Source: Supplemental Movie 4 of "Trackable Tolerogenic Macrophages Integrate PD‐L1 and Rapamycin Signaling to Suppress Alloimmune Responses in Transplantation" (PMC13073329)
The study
The authors modify mouse RAW264.7 macrophages with IFN-γ (to raise PD-L1) and an azido sugar (for click labelling), let them take up rapamycin-loaded PLGA nanoparticles, and test them in culture and in mice with skin grafts.

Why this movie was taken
The text does not describe Movie 4. It most likely belongs to the live-cell imaging of macrophages carrying nanoparticles, with or without LPS, a bacterial product used to mimic inflammation. The printed label is "Untreated", probably meaning no LPS; this is inferred. Grey is the transmitted-light image of the cells. Red is probably DiI, a dye carried by PLGA nanoparticles in place of the drug. The red circle is not explained. Single panel, 50 frames; frame interval and total time are not given. Scale bars: 20 µm (lower right) and 29.2 µm (lower left).

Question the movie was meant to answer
In untreated cells, where is the red signal relative to the cells, and does its position or amount change over time?

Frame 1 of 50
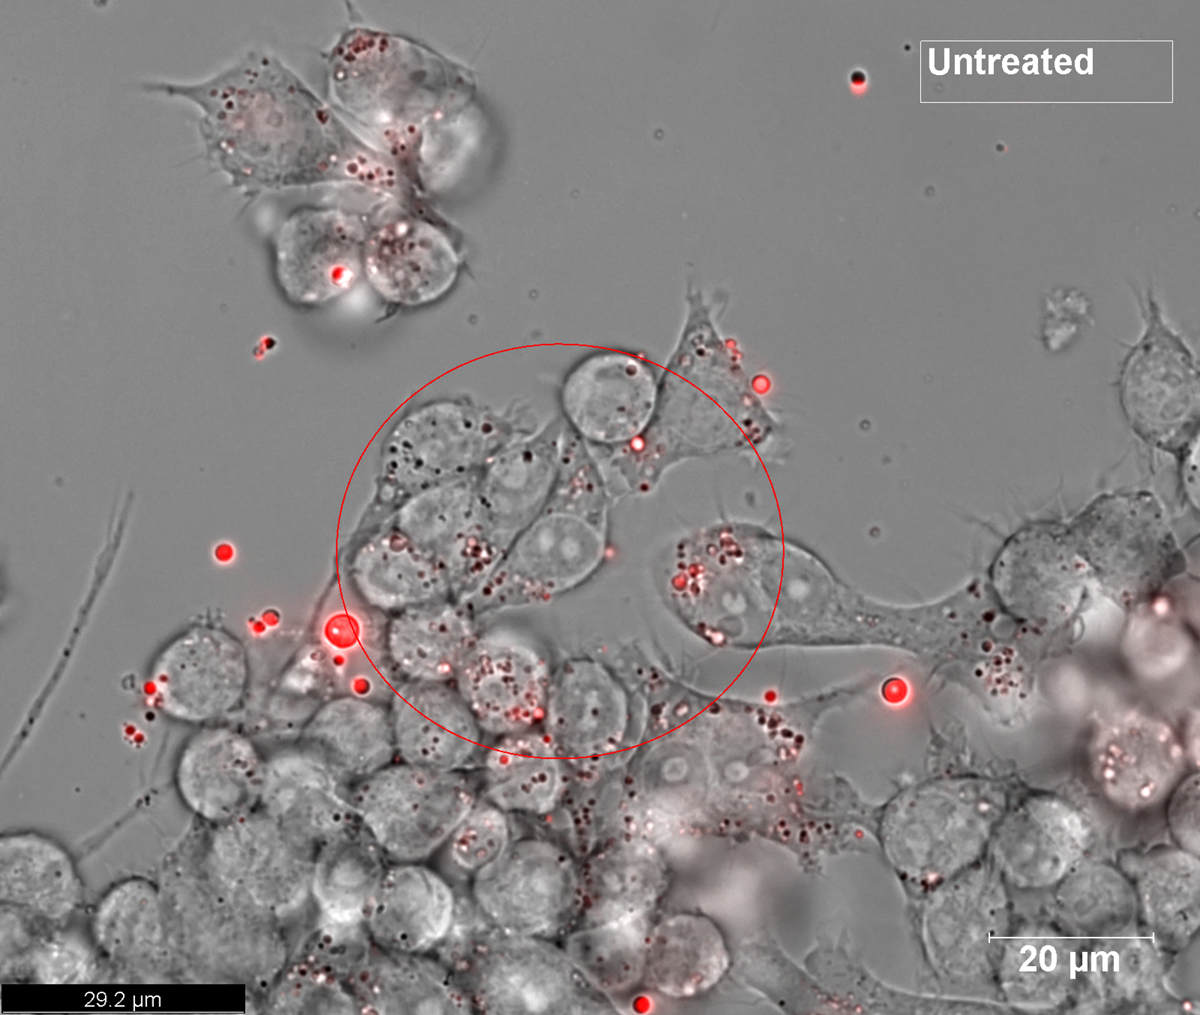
These are RAW264.7 macrophages, phagocytes that normally sample their surroundings with filopodia and ruffles, engulf particles, and move them through phagosomes that mature by fusing with lysosomes. Here the cargo is PLGA, a slowly hydrolysing polymer, probably marked with DiI. The movie probes whether resting cells, presumably without LPS, keep that cargo, redistribute it or lose it. DiI reports the dye rather than rapamycin, and could transfer from particles to membranes.

At the start, many cells already appear loaded. DiI-positive granules about 1 µm across cluster in the cytoplasm, often beside the nucleus, and leave the nuclei with their visible nucleoli clear, as expected for cargo in endolysosomes, although no compartment marker confirms this. Loading is uneven: some neighbours hold many granules and others almost none. Many granules look dark with little dye signal, so they may be weakly labelled particles or the cells' own vesicles or lipid droplets.

Brighter spheres, some 3–4 µm wide, lie between cells or against their edges. They are too large for single nanoparticles and are probably oversized particles, aggregates or dye-rich droplets; one frame cannot tell uningested from released material. The cells look viable: most are rounded and packed together, while others spread, extend filopodia or stretch long processes.

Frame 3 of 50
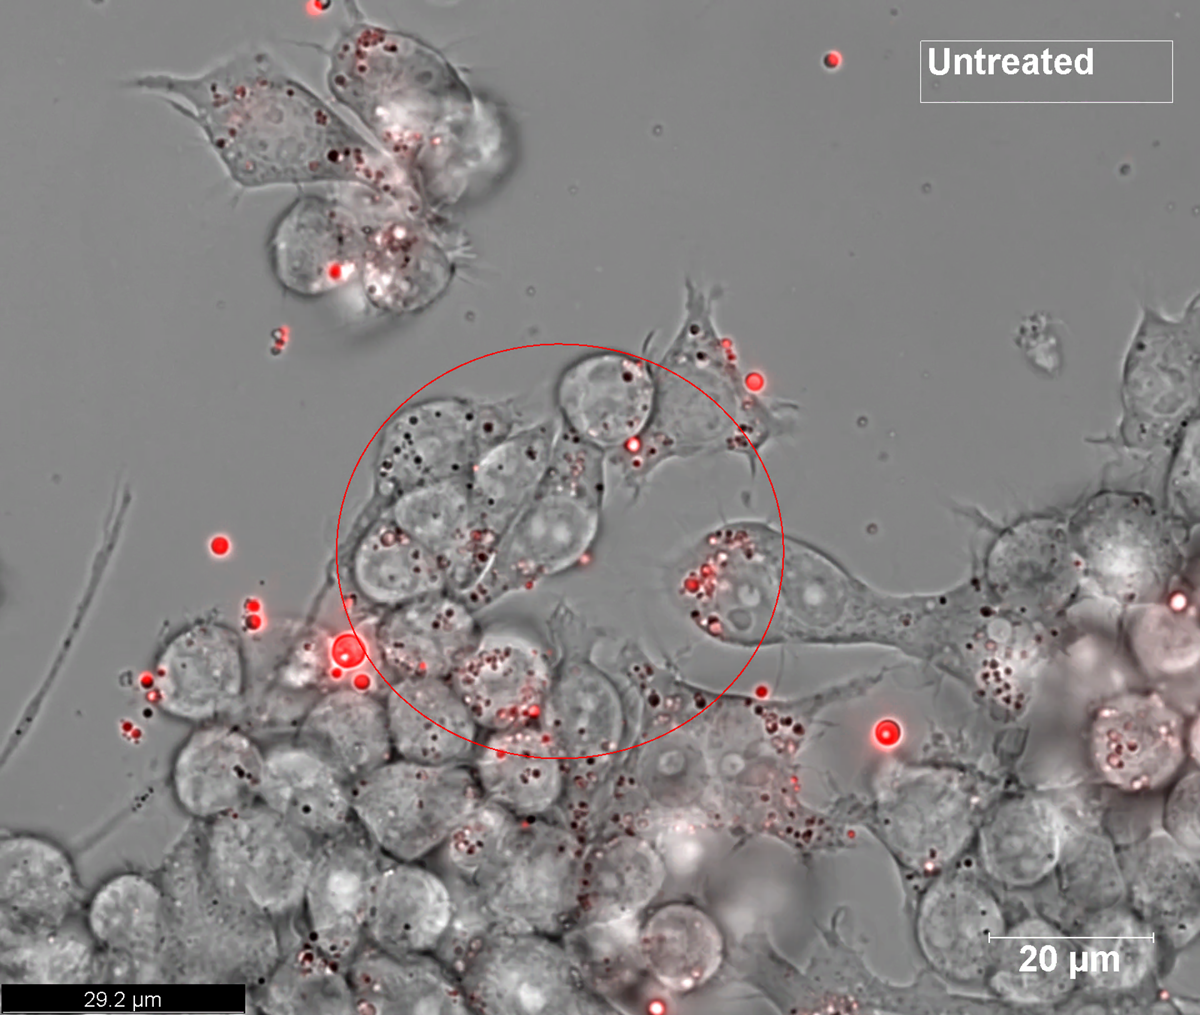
The macrophages keep remodelling their actin-rich edges while holding on to their cargo. The round cell below the large extracellular DiI-positive sphere extends irregular ruffles, and by frame 3 the sphere has shifted about 5 µm, from beside a neighbour's thin process to near this cell's edge. This could be capture by a protrusion or passive drift; no engulfment is visible.

The elongated cell, which appears to have two nuclei, draws in its blunt end by about 3 µm. Its DiI-positive granules shift with it and stay gathered there, as expected for vesicles held in the cytoplasm and moved locally along the cytoskeleton. Across other loaded cells, granules rearrange slightly without clear loss or gain.

Unattached particles tumble in the medium, their dye offset from their dark bodies, probably because they move between channel exposures. Mobile granules in cells could be misregistered too, so some may be less dye-poor than I suggested.

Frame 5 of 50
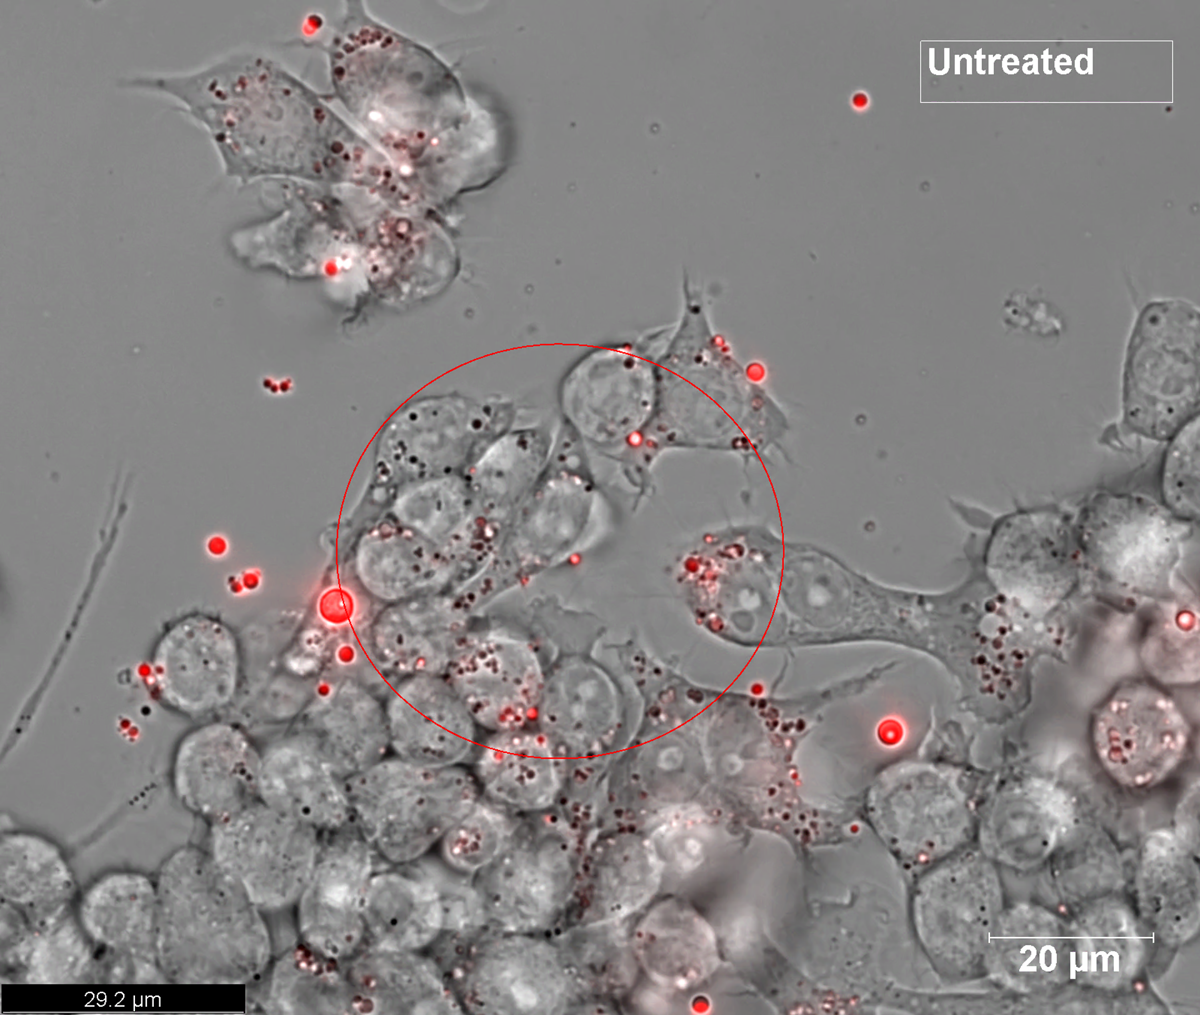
The macrophages keep reshaping within a few frames while holding their cargo, so carriage seems largely uncoupled from edge movement. In the small separate group, a rounded cell flattens and pushes out a broad lobe between frames 4 and 5, probably by actin polymerisation; the bright DiI-positive sphere stays at its base. At the far end of the elongated cell's process, a narrow extension reaches toward the cells below in frame 4, then pulls back into a blunt lobe. Granules remain packed there, although more being in focus could mimic gathering.

The extracellular sphere I considered possibly captured only shifts about 1–2 µm and returns, while the cell below raises a ruffle beside it, so directed capture now looks less likely. The largest sphere moves about 5–6 µm along the cluster edge, mostly in the last step, perhaps carried by a cell surface or drifting. No uptake or release is visible.

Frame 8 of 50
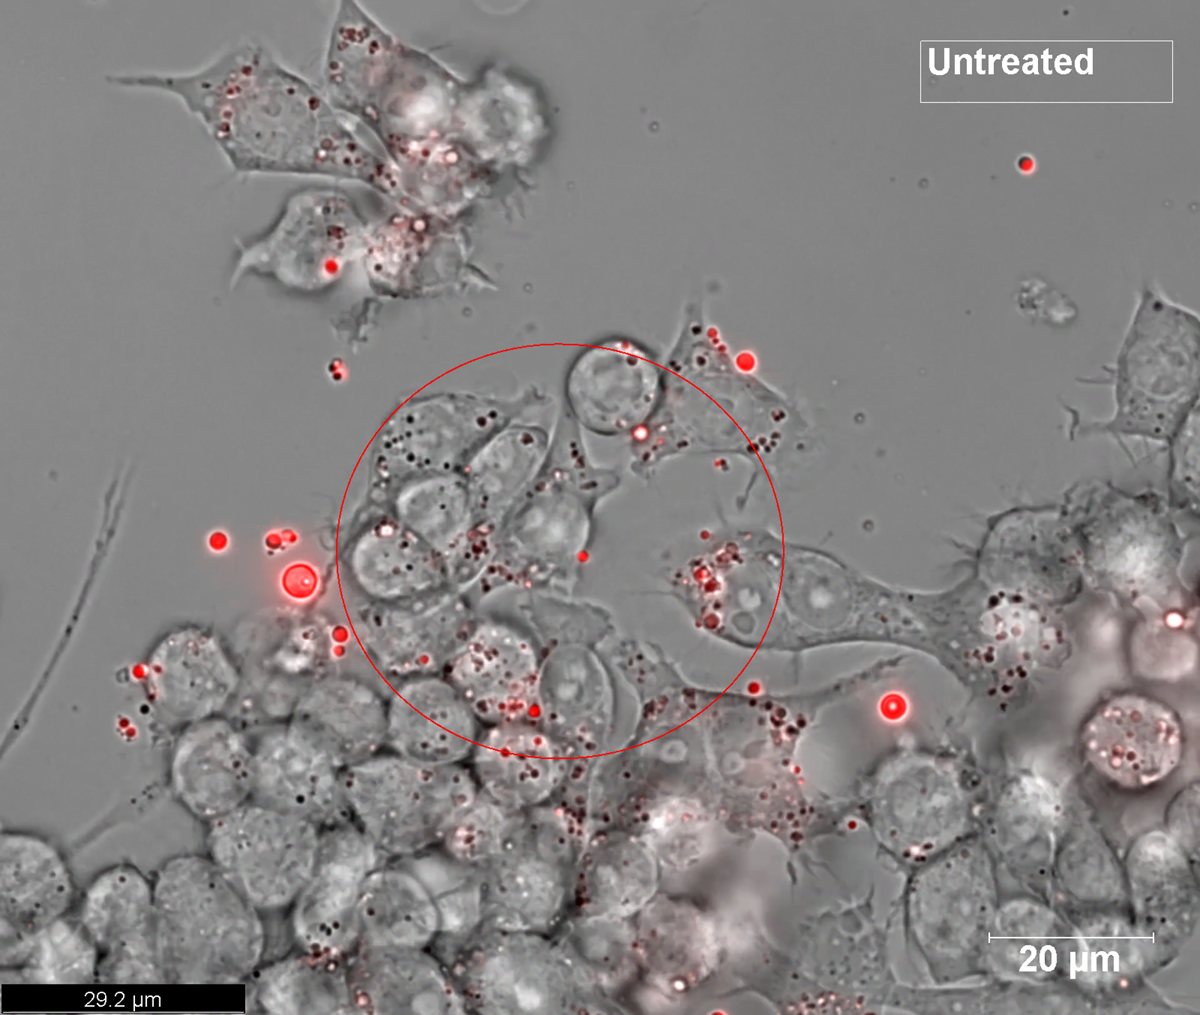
The macrophages cycle through protrusion and retraction while keeping their cargo. In the separate group, the cell with the broad lobe draws it in by frame 6, rounds, then sends out a pointed process by frame 8. Its bright DiI-positive sphere stays beside its body, supporting the earlier idea that carriage is largely uncoupled from edge movement, though whether the sphere is inside remains unclear. A ruffled neighbour moves outward from the pile.

Next to the triangular cell, another macrophage becomes more spherical with a sharper rim, probably by weakening adhesion and raising cortical tension. Rounding can precede division, but no condensed chromosomes are visible.

The largest sphere leaves the cluster edge, moving about 5 µm into the medium over frames 6–8, so it was at most weakly held, and passive drift now looks likelier than carriage by a cell. Granules inside cells rearrange locally, with no clear uptake or release.

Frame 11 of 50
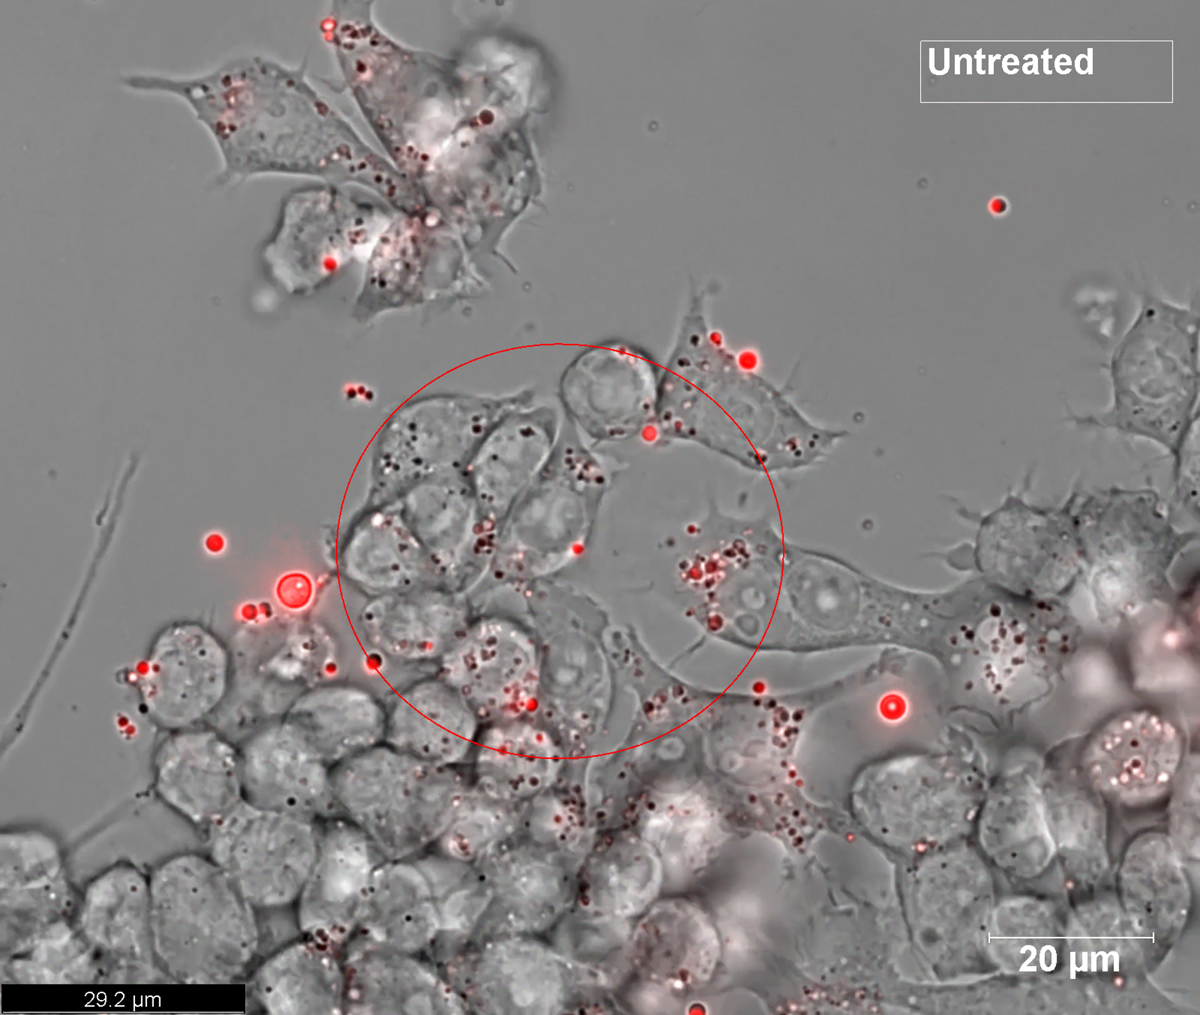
The macrophages continue local protrusion and retraction without visibly gaining or losing cargo. In the separate group, two long cells part along a narrow cleft while a neighbour spreads, suggesting remodelled contacts and traction. The lobed cell blunts its pointed process, with its bright DiI-positive sphere again left in place. The triangular cell extends a pointed tip outward. The rounded cell beside it is less circular by frame 11, making division less likely.

The loaded cell at the far end of the elongated cell's process disperses its granules around a pale centre. Probably its cytoplasm is flattening while vesicles shift locally along the cytoskeleton, though a focus change could contribute. Pale vacuoles there may be macropinosomes.

At the cluster edge, two DiI-positive particles separate as one moves about 5 µm toward a cell junction. Surface transport or passive rolling could explain this; no phagocytic cup is visible. A small clump drifts toward the cells, whereas the isolated extracellular sphere stays fixed, probably adhered.

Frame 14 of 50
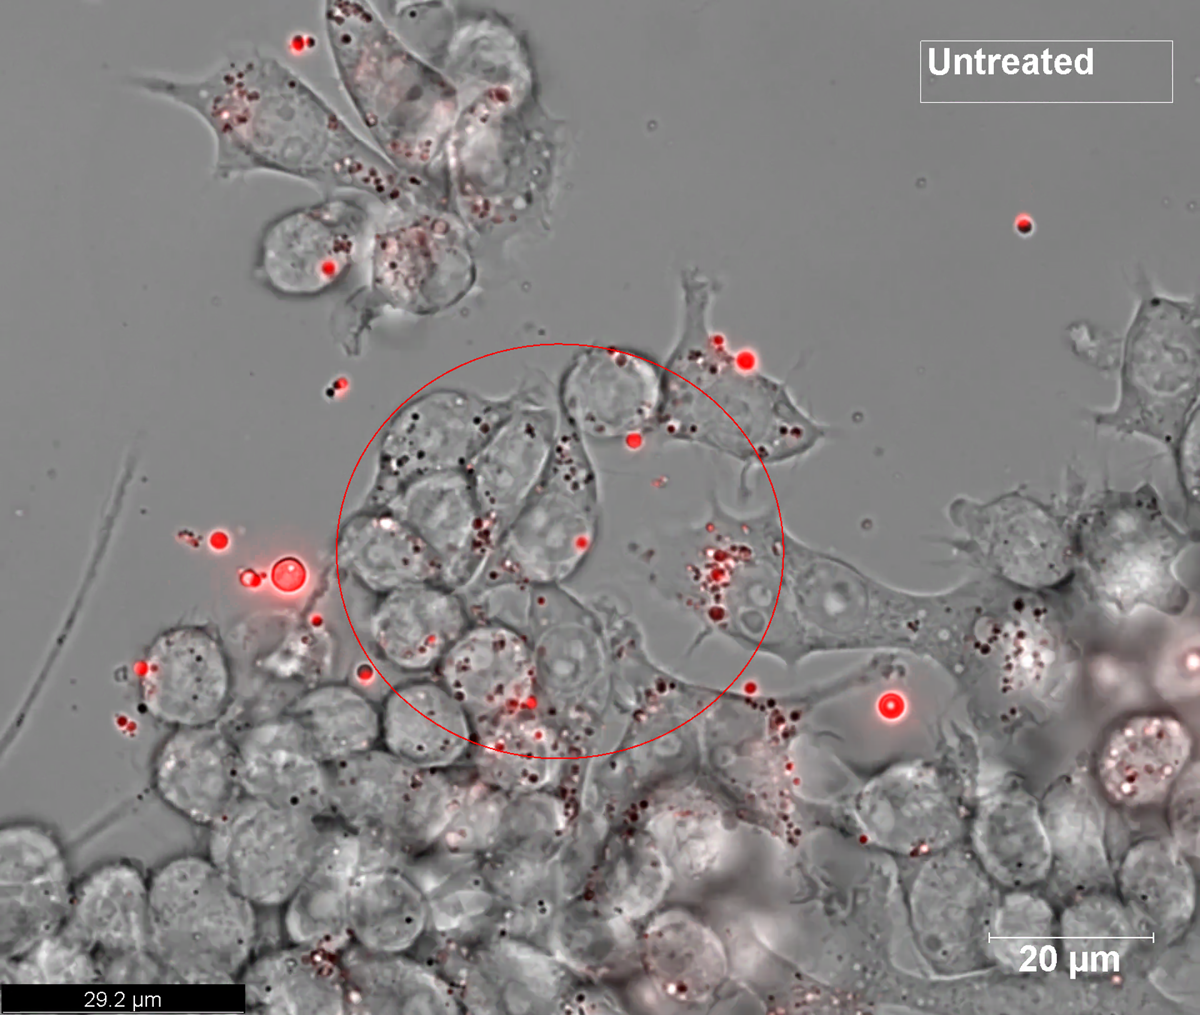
The macrophages keep turning over their edges and contacts, and their internal cargo stays with them. In the separate group, the lobed cell withdraws its protrusions and rounds into a smooth outline by frame 14, probably as adhesion weakens and cortical tension rises. Its bright DiI-positive sphere now lies within that outline, making an internal position likelier, though attachment above or below remains possible. The piled neighbours spread apart, and one trails a ruffled process. The triangular cell pulls its newly extended tip back about 3 µm, so that extension was exploratory rather than sustained migration.

A DiI-positive pair that touched a cell edge in frame 11 is free again from frame 12. A similar pair already floated beside this cell in frames 3–7, so this is probably brief contact by a drifting particle rather than release from the cell. Near the isolated extracellular sphere, a small particle creeps about 1.5 µm to a rounded cell's margin, a possible capture without a visible cup. In frame 14, faint specks appear beyond the elongated cell's blunt end; its granules remain, so drift into focus is likelier than release.

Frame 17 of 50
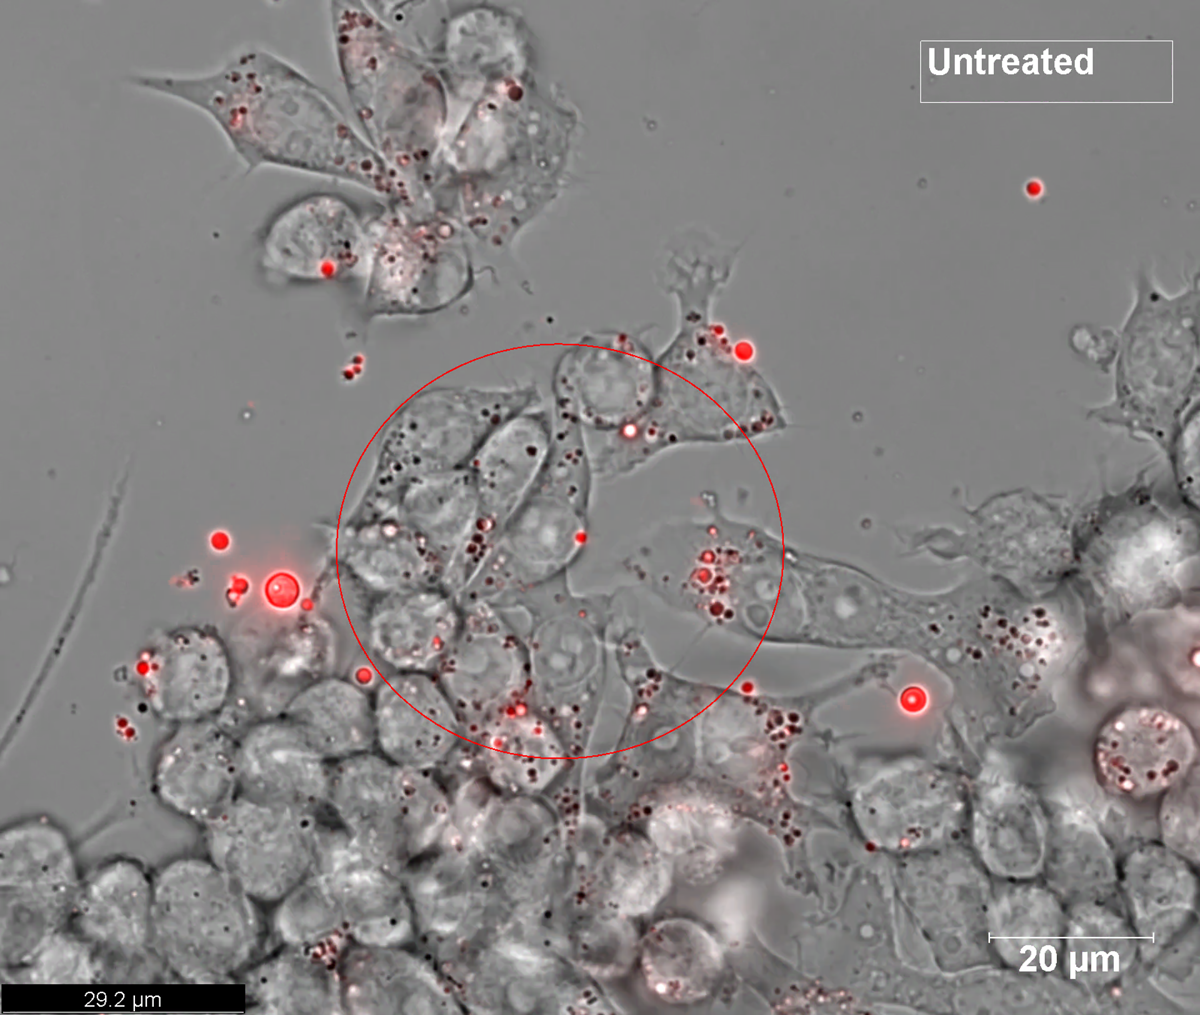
The macrophages keep exploring with thin actin-rich sheets, and one may be capturing a particle. The triangular cell pulls in its pointed tip by about 5 µm, fans out the end of its long process, and by frame 17 spreads a thin sheet beneath or beside its rounded neighbour. The DiI-positive sphere that had sat outside that neighbour's edge now lies within this sheet's outline. Engulfment is possible, but no cup is visible and the sheet may simply overlap it.

The elongated cell spreads a thin lamella beyond its blunt end while its granules stay clustered behind, probably because the sheet's dense actin excludes vesicles. Some specks I called drift may have been within an early part of this sheet. Meanwhile its body creeps the other way: the leading nucleus is now about 6 µm from its frame 1 position, but the DiI-positive granules have moved only about 2 µm. The cell is therefore shifting slowly, and cargo lags behind the nuclei.

The lobed cell bulges in frame 16, then withdraws, leaving its sphere at the margin, which weakens my case for an internal position. The isolated extracellular sphere shifts about 2.5 µm in the last step, so it was not firmly adhered. Granules inside cells show no clear loss.

